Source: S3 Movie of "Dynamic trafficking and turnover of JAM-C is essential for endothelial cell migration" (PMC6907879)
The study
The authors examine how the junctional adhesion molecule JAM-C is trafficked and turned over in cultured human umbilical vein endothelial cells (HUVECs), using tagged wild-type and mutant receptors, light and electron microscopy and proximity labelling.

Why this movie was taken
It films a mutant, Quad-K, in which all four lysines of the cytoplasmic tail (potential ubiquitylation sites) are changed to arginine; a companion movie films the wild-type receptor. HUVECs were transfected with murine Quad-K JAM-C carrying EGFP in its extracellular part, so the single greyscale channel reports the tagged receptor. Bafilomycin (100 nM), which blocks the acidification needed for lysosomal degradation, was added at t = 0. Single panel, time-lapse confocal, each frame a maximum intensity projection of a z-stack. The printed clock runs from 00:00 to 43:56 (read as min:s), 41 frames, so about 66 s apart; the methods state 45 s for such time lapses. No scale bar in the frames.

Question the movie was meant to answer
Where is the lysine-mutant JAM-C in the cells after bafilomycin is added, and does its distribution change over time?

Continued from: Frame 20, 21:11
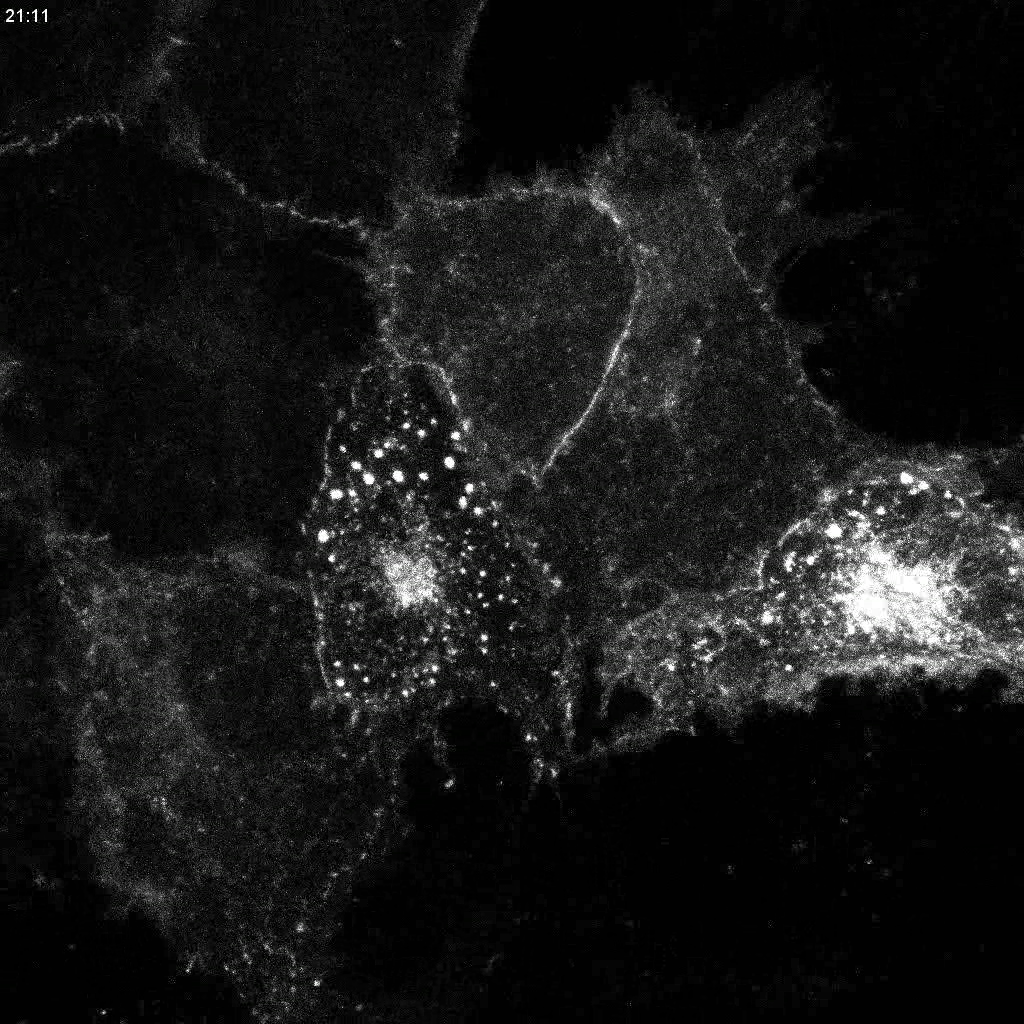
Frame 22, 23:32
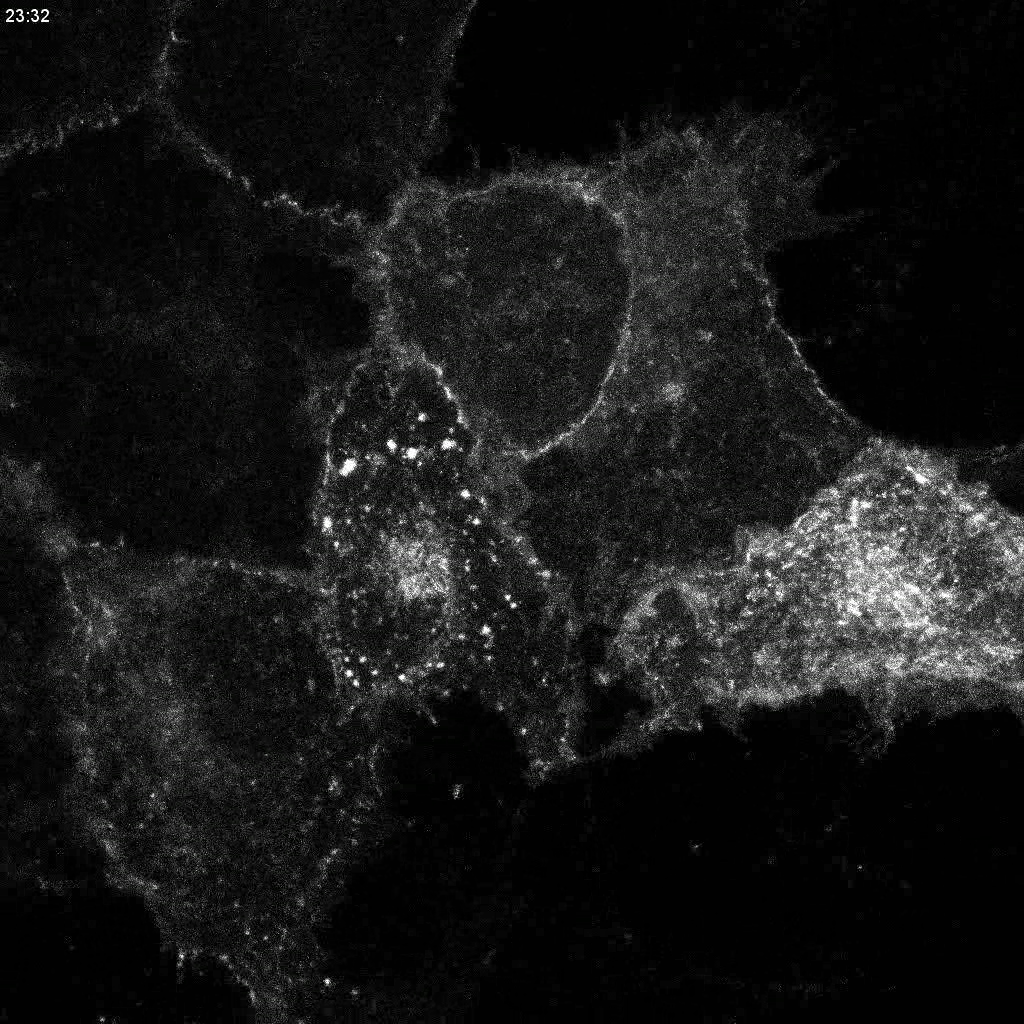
The brightest cell completes its exit from the vesicle phase. At 21:58 its Quad-K puncta are still visible but clumped, and its left end throws out looping ruffles over the neighbour. By 23:32 the large round vesicles are gone, the saturated central pool has dispersed, and Quad-K covers the whole cell in fine streaks, with a ruffled edge replacing the thin border. The streaks are probably folds and ruffles of plasma membrane, so exocytosis or recycling of the stored receptor is likely. Tubulation or fragmentation of the pool, or a stack sampling more of the lower surface, could also contribute.

The cell below the V may be starting the same change: its vesicles are fewer and partly clumped, its pool dims, and its upper outline strengthens. The V cell stays vesicle-poor, and its junction now curves round its lower end, making a nearly closed oval. Vesicular Quad-K is thus being lost while surface labelling persists, the opposite of progressive lysosomal trapping.

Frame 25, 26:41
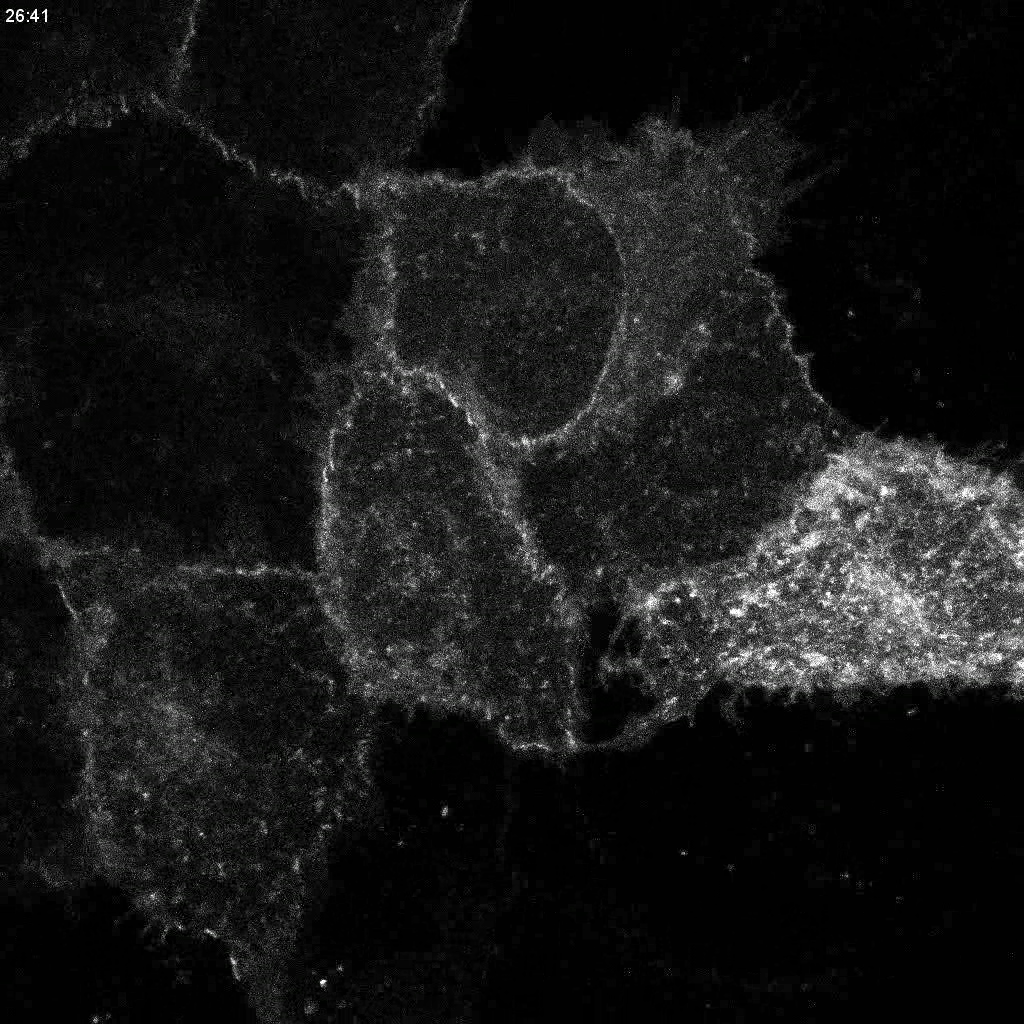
The cell below the V now completes its own exit from the vesicle phase. At 24:19 it still holds a few large Quad-K vesicles and a thinning central pool. By 25:53 nearly all of both are gone, and its outline becomes an almost continuous junctional line, while the vesicle-free membrane over its middle changes little. The cell's total label stays roughly constant, so receptor has mainly been moved, from the interior to the margin, rather than lost. Lysosomal destruction or renewed EGFP quenching would instead cut the total, and both should be opposed by bafilomycin. Rapid return to the plasma membrane is therefore the likelier route, though tubulation into unresolved carriers remains possible. A drift of the stack toward the cell base could mimic part of this, but would not easily explain the staggered timing or the steady total. This cell and the V cell each stayed vesicle-rich for roughly 11-13 minutes.

The brightest cell keeps its dispersed label, but fine streaks coarsen into patches, probably ruffles or clusters. Its lower lamella narrows to a spiky edge and its left end frays into fibres around a gap. Small puncta appear at that end, too few to call a new vesicle phase.

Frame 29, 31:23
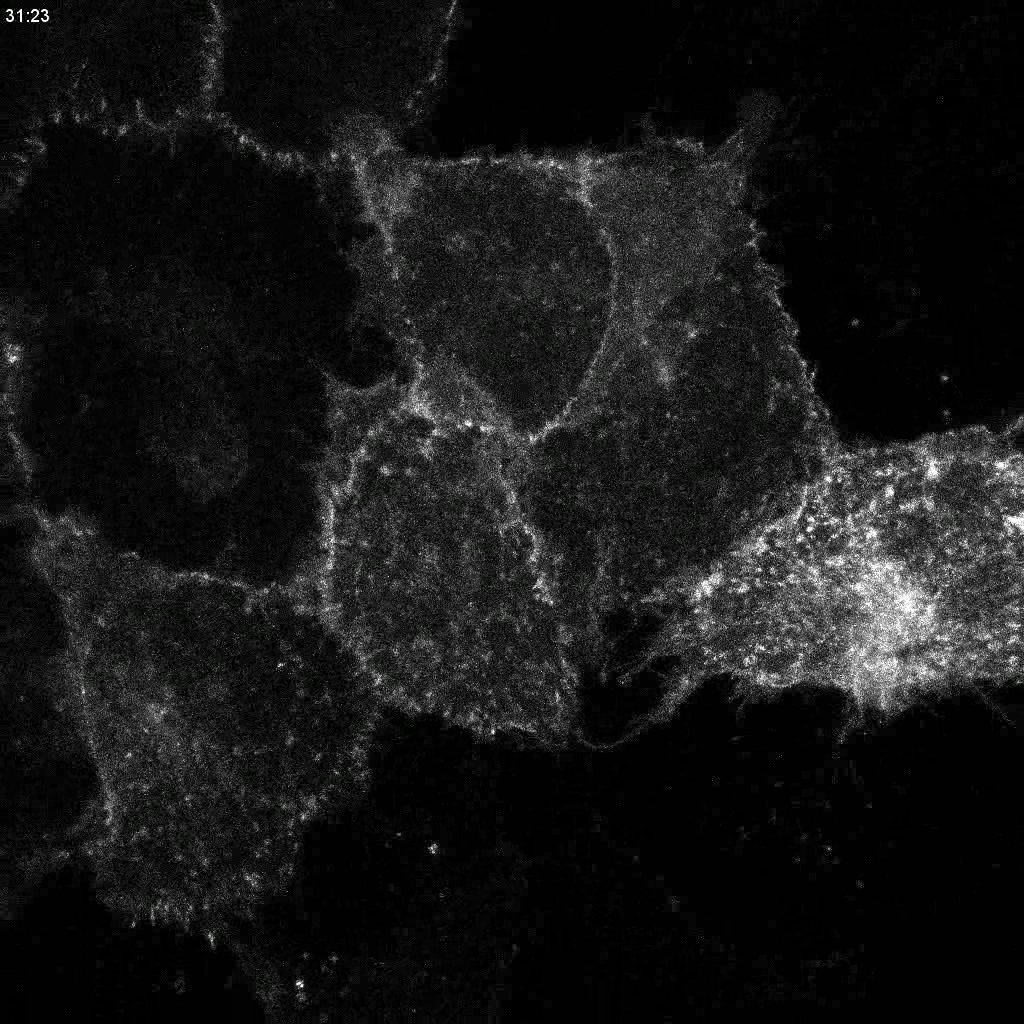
The brightest cell appears to be regathering some Quad-K centrally about five minutes after it dispersed. A hazy patch forms around the cell's middle from 27:28 and is dense by 31:23, while the coarse patches break into smaller puncta, some of them round, near the border with its neighbour. Renewed endocytosis feeding a recycling compartment could explain this. However, a lamella bulges from the lower margin at 29:02 and draws back to a spiky edge, and the haze reaches that edge, so some of it may be folded surface membrane in a contracting cell. The left end also pulls back, leaving more fibres.

The V cell and the cell below it do not refill with large vesicles. Both keep even surface haze, fine puncta and junctional Quad-K, although their shared contact widens into a band, probably overlapping membranes. The neighbour to the right of the V cell trades its spiky upper lamella for a straighter edge with one blunt protrusion. Half an hour into bafilomycin, junctions are still remodelling without losing the receptor.

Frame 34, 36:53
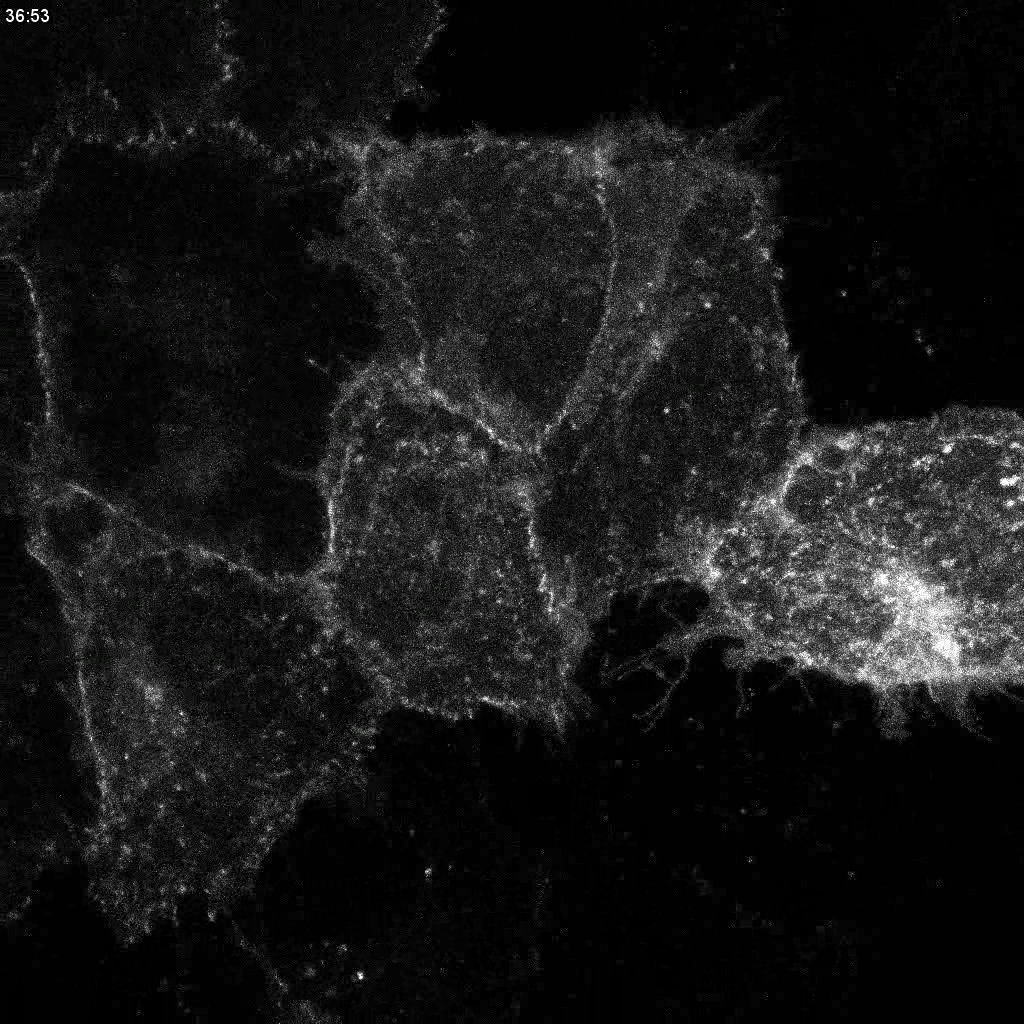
The brightest cell rebuilds its edge and lets go of a neighbour, while its Quad-K does not return to a full vesicle phase. Until 32:57 a thin tether joins its left end to the cell below the V; by 34:31 the tether is gone, and branched retraction fibres line a wider gap. From 34:31 its upper border thickens into a bright band, then dark, round clearings rimmed by receptor appear behind it. These are probably looping ruffles or membrane folds; macropinosomes or vacuoles are possible.

Its round puncta near the border give way to finer, irregular clusters, with a few large bright ones remaining farther inside. The central patch persists as the edge changes, which favours a real internal pool over transient folding, although it still abuts the lower margin.

Moderate expressers keep surface and junctional Quad-K with only fine puncta. The broad contact between the V cell and the cell below narrows to a sharp line, so overlapping membranes probably slid apart. Nearly 37 minutes into bafilomycin, there is still no progressive vesicular trapping.

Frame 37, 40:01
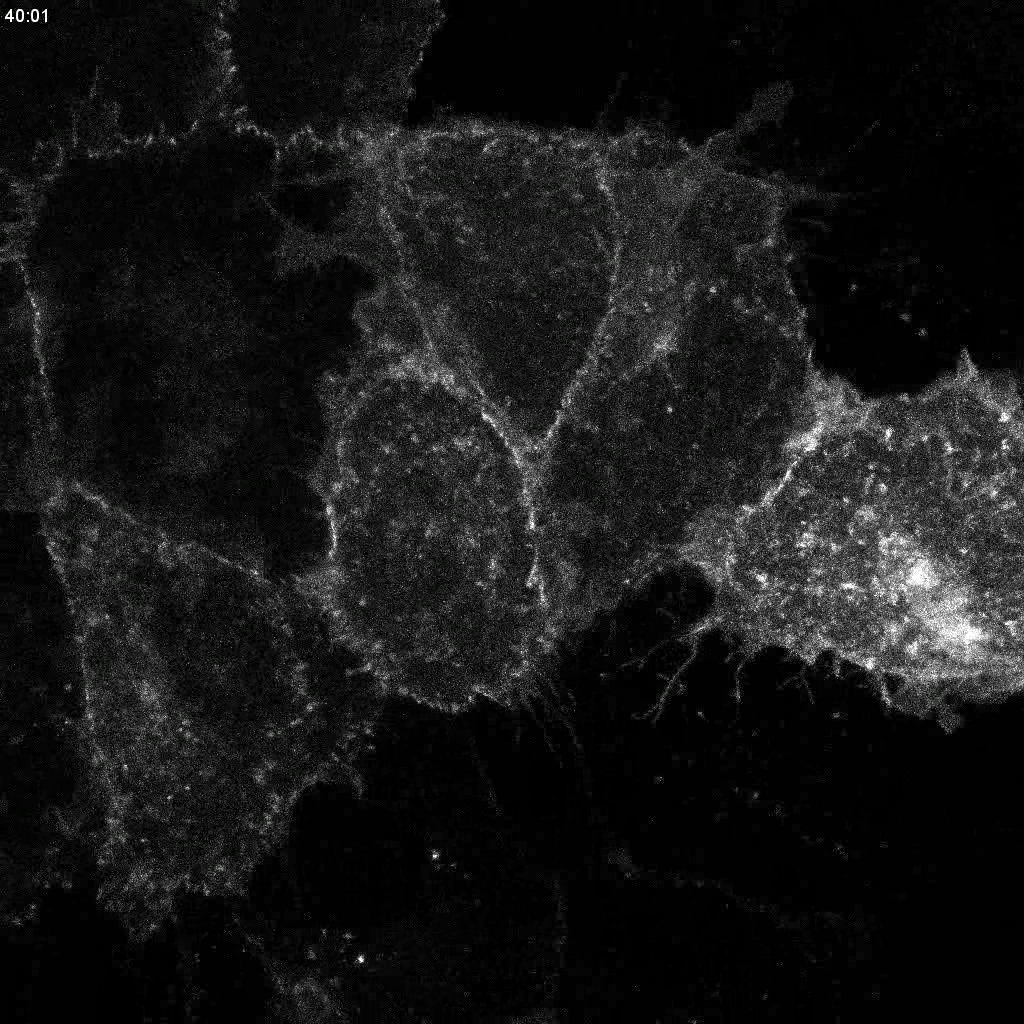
The brightest cell smooths its contact with the neighbour, while its Quad-K stays mostly in surface haze and a central patch. The receptor-rimmed clearings at that border collapse into a streaky band by 37:40, a straighter line by 38:27 and a thin junction by 40:01, with small lamellae at both ends. Such rapid flattening favours ruffles or folds over stable vacuoles, though shrinking macropinosomes remain possible. Some puncta look rounder from 38:27, but their number rises only briefly and is lower again by 40:01, so the cell is not refilling with vesicles. By 40:01 the central patch resolves into bright clumps set back from the lower margin, which supports a real internal pool, probably recycling or Golgi membrane.

Moderate expressers keep sharp junctional Quad-K and fine puncta, without large vesicles. The V cell spreads a lamella leftward, and the cell below withdraws its lower right corner, leaving retraction fibres. At 40 minutes into bafilomycin, the endothelial cells still remodel their contacts, surface receptor persists throughout, and vesicular Quad-K does not build up.

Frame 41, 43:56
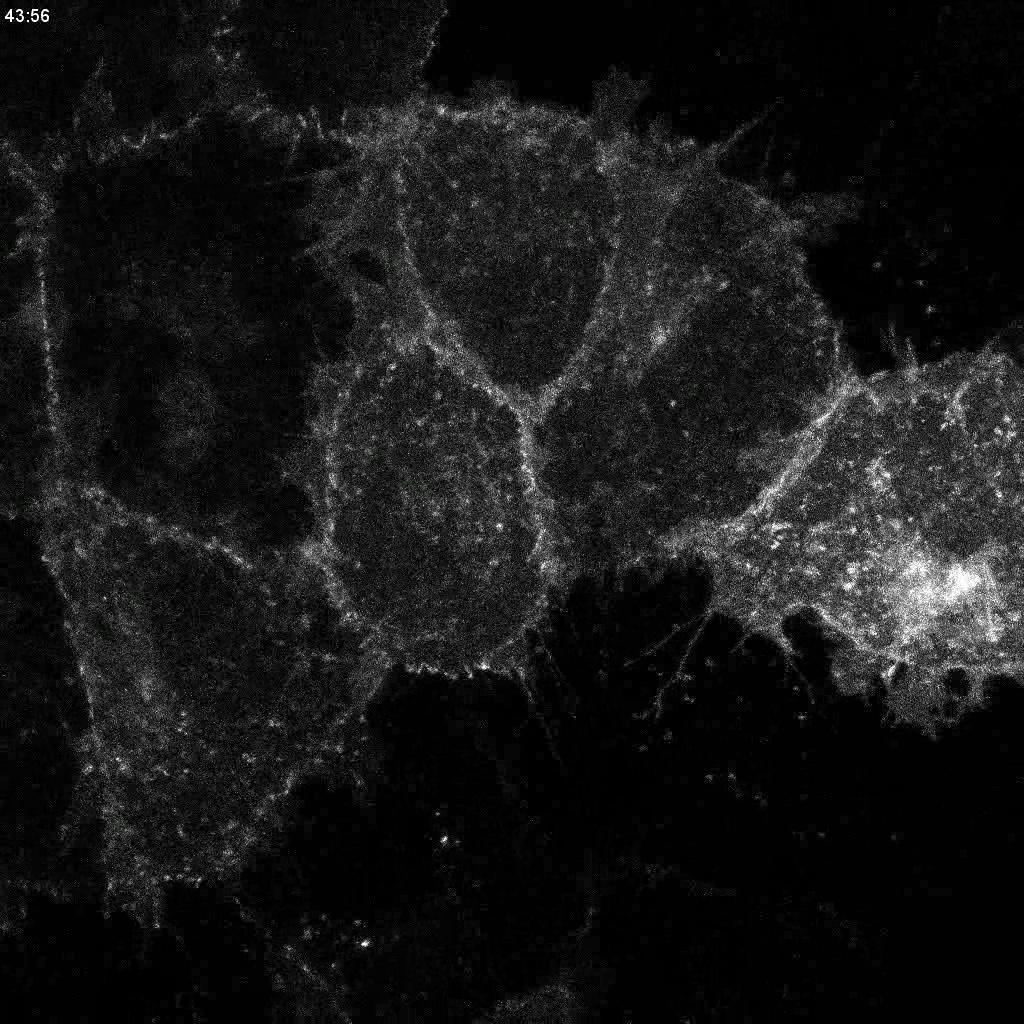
Quad-K ends the movie still mainly at the surface and junctions. The brightest cell does not enter a second full vesicle phase: its puncta stay small and irregular, and the clumps of its central pool merge into one hazy, fibrous patch by 42:22 that persists to 43:56. The pool probably reflects receptor held in a recycling or Golgi compartment.

Its edges keep remodelling. The thin contact with its neighbour ruffles over at 42:22-43:09, then settles into a broader band of parallel strands, probably overlapping membranes. A lamella spreads from its lower margin and opens holes by 43:56, while scalloped edges hang between retraction fibres.

The cell below the V keeps a nearly continuous junctional outline as its lower edge withdraws, and the V cell's right-hand neighbour advances its outer margin. Forty-four minutes into bafilomycin, vesicles have come and gone without lasting build-up, consistent with Quad-K largely escaping lysosomal sorting. The companion wild-type film differs: bright vesicles there increase and persist to 49 minutes, mostly near the cell centres. One field of each fits a role for the lysines but cannot prove it.

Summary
Endothelial JAM-C is held at cell-cell contacts by pairing between neighbours, while endocytosis, recycling and degradation turn it over. At 00:00, Quad-K lined junctions and surface membrane and filled a compact central pool, probably Golgi or recycling endosomes. An even dimming by 01:34 was probably an imaging change; the loss of signal at 02:21 was almost certainly defocus, as the pattern was back by 03:55. Cells then passed through vesicle-rich phases at different times. The brightest cell had distinct puncta by 01:34-03:55 and lost its large vesicles by 23:32. The cell inside the V-shaped contact filled at about 07:00 and emptied by 18:03; the cell below it filled from 12:33 and emptied by 25:53. The elongated and dim cells gained smaller puncta by 12:33 and lost them by about 18:00. In the cell below the V, total label stayed about constant while its margin brightened, so receptor was probably returned to the plasma membrane, although no fusion event was resolved. The brightest cell regained a central pool by about 31:00, but no full vesicle phase. Edges ruffled and retracted throughout, and at 43:56 junctions remained labelled.

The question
Mostly answered for this field. After bafilomycin, Quad-K sits mainly at junctions and the surface, with a variable central pool and vesicles. Its distribution changes, but transiently: bright vesicles peak at about 15:41 and are nearly all gone from about 26:00, with overall fluorescence steady, so there is no lasting vesicular build-up. In the companion wild-type movie, bright vesicles instead rise about threefold over 49 minutes, cluster mainly near the cell centres and persist. Other work links JAM-C ubiquitylation by CBL to sorting into multivesicular bodies and degradation (PMC12350915), so the contrast fits Quad-K largely escaping that route. Single fields cannot prove it, and the vesicles cannot be identified without organelle markers. Few cells, mosaic overexpression, omitted time points, EGFP dequenching and a 44-minute window limit the answer.

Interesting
1. Neighbouring cells fill and empty at different times, two of them over roughly 11-13 minutes, and the wild-type field shows no such emptying. This could be regulated bulk recycling, or a response to bafilomycin or illumination. I am fairly confident of the staggering, less so of its cause. Test: image vehicle-treated cells at lower light, with Rab5, Rab11 and LAMP1 markers and a surface-quenchable tag.

2. Central pools disperse around the time puncta or large vesicles disappear, in the elongated and dim cells, the V cell, the cell below and the brightest cell, between about 15:41 and 25:53; the V cell's right-hand neighbour began to dim earlier, at 07:03. Pool and vesicles may belong to one connected recycling system, or a Golgi pool may disperse separately. Confidence is moderate to high that the dispersal is real, lower on its route. Test: Golgi and Rab11 markers, with photoactivated Quad-K in the pool.

3. The contact around the cell below the V fades while its vesicles fill (12:33-14:54), then becomes nearly continuous as they empty, with margin label rising by roughly 40% between 21:58 and 26:41 at constant total. Junctions may exchange receptor with endosomes. Confidence is moderate, because overlapping neighbours also contribute to the margin. Test: pulse-label surface receptor, block dynamin, and measure junctional recovery.

